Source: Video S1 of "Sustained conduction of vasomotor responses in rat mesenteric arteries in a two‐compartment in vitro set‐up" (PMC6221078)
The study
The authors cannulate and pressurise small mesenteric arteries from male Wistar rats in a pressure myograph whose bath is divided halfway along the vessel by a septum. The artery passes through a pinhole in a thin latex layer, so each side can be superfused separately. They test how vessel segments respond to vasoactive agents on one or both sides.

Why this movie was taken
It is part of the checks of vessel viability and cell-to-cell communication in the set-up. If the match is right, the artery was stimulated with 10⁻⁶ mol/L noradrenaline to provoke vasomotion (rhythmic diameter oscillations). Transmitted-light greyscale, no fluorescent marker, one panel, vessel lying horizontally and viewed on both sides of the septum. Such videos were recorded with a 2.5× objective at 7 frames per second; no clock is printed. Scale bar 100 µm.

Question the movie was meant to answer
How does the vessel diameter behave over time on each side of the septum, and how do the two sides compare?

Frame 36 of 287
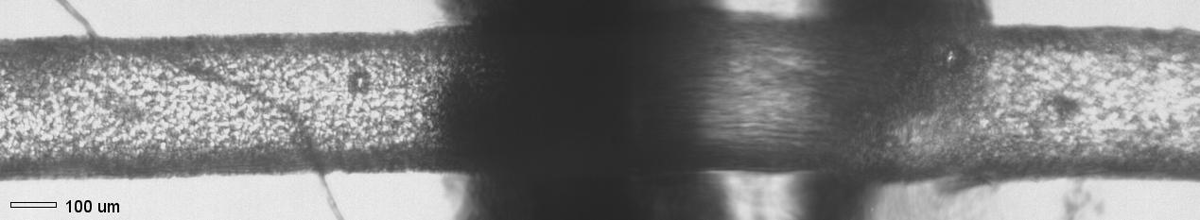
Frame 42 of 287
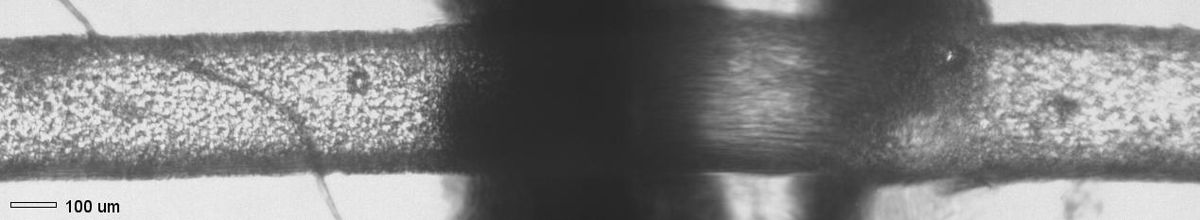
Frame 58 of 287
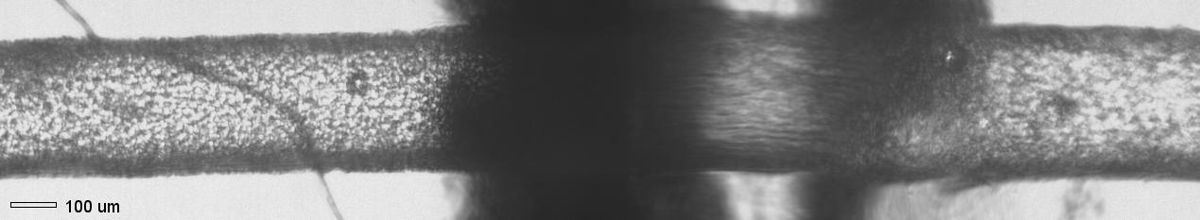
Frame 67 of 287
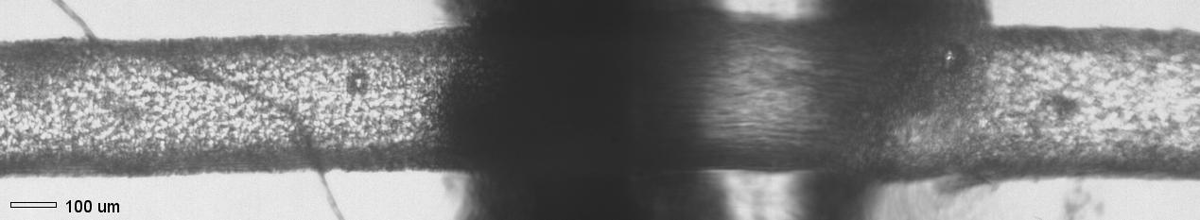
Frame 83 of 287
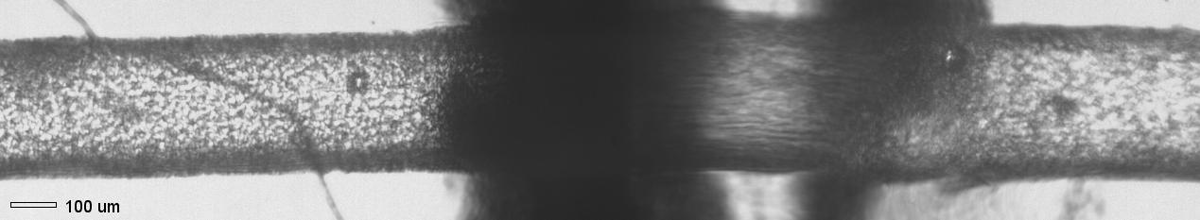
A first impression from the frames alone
Each cycle sweeps along the left segment toward the septum. Seen: the far end turns 0.2-0.35 s before the wall beside the septum, with the same order in every cycle, giving an apparent speed of about 3 mm/s at the assumed frame rate. Established: vasomotion in this vessel type is thought to be synchronised by gap-junction current, with conducted smooth-muscle events reported at a few mm/s. Inference: the leading region on this side probably lies outside the field, away from the septum, so the septum region follows rather than drives. A gradient in local response speed, or mechanical hindrance beside the septum, would also look like a wave.

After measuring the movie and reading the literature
Left artery segment pulses slightly out of step
In one rhythmically pulsing rat artery, the wall beside the dividing septum turned about a quarter of a second after the far visible end in every measured half-cycle, but the delay was patchy rather than a steady travelling wave, and the segment across the septum slipped from late to early.

What is missing comes first: no calcium or voltage signal, no blocker, no view of the left cannula end, and only about six and five cycles. Cause and origin are therefore untested.

The left segment of this pressurised rat artery does not turn at one instant. The far visible end leads the wall beside the septum in 11 of 11 half-cycles, by 1.6-2.6 frames, about 0.22-0.37 s at the assumed 7 fps. The first reader's order, delay and roughly 3 mm/s are real in this one vessel. Wall texture gives the same profile (r 0.88), and both walls share the trend. A zero-lag synthetic vessel with the measured lengthwise motion returns almost none, while a planted wave is recovered.

'Sweep' is too strong. The lag rises by about one frame at x 70-90, falls back at 170-190, then climbs to a late zone at 350-430; over x 90-330 there is no delay toward the septum. A step fits slightly better than a line. The profile recurs between early and late half-cycles (r 0.98), so it is patchy but not noise. The reader's refutation test is partly met: delay is not linear, though the walls do not disagree in trend.

A leader outside the left field is not established. Relative to the left far end, the right far end goes from 3.3 frames late to 2.9 early, moving earlier in 10 of 10 steps; in s006 it goes from 1.6 late to 3.8 early, 9 of 9 steps, with texture tracking agreeing. In s006 the left lag itself shrinks and reverses in the last 3 of 10 half-cycles, which argues against a fixed brake there. In the main movie, however, the left lag stays flat after four half-cycles while the right keeps moving, so it does not simply follow the right side, and restraint near the septum may contribute. Imperfectly coupled oscillators are my best reading, at about even odds; the slip may also be phase settling.

The paper plots this vessel in Figure 2D, calls peak dilations simultaneous and estimates at least 2 cm/s; it reports no lag in the passages and figures I read. Conduction at 2.5-2.8 mm/s is known in this artery for smooth-muscle action potentials under TEA and BayK 8644. A lag of a few frames is thus a new case of a known kind. What is left is that 'synchronised' in these two movies means within a few frames, with drift. Longer recordings with both ends in view, calcium imaging and a gap-junction blocker would decide whether the sides lock or keep slipping.

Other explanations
(1) Uniform conducted wave at about 3 mm/s entering from beyond the left edge, about 15%. For: 11 of 11 end-to-end order and published speed. Against: no delay over x 90-330, reversals of about 1 frame, whereas a planted wave looks straight in the same pipeline. (2) Mechanical restraint or slower response beside the septum, about 25%, perhaps contributing. For: largest lags at x 350-430, step fit slightly better than line, lag nearly constant in the last 8 half-cycles. Against: amplitude does not fall with lag (Spearman 0.30, p 0.18; a weak test, as a small lag predicts little loss), dilation and constriction lag alike, x 90-150 is also late, and in s006 the lag reaches zero and reverses. (3) Edge-tracking or axial-sliding artefact, about 5%. Against: PIV and zero-lag control. For caution: an exaggerated 1 px quadrature axial motion gives errors up to 0.7 frames near the septum. (4) Sideways bounce or twist, about 5%: could explain local wall-to-wall differences but cancels to first order in diameter.

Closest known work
Nearest: PMC6169741 (passages opened): rat mesenteric arteries, conducted calcium waves and constriction at 2.5-2.8 mm/s, spread blocked by a gap-junction inhibitor; same vessel type and apparent speed, but action potentials in TEA plus BayK 8644, not noradrenaline vasomotion. PMC6221078 (passages and figures opened): same movie, called simultaneous and at least 2 cm/s. PMC13198173 (passages opened): review citing upstream bat-wing vessels leading downstream ones in phase. PMC4188025 (passages opened): nearly uniform synchronous vasomotion in mouse ear arterioles, no lag map. PMC7418934 (passages opened): phenylephrine vasomotion in rat mesenteric arteries; no spatial phase in the passages read. Left as new: the patchy lag profile in one vessel and the slip across the septum in two movies.

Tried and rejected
A first edge tracker failed where the scale bar, nerve strand and latex cross the search path; replaced. The main movie is not looped; s006 is. Left axial motion gave no stable phase. Short-time Hilbert phase was noisy and not monotonic, with edge effects, and was not relied on. Edges and PIV disagree on the size of the main right near-septum slip (-0.83 against -1.81 frames in the last window) but not its direction. Lag against amplitude or mean diameter: not significant. In s006 only right-side sites with valid diameters were kept. The idea that the left near-septum wall is pulled along by the right was dropped for the main movie.

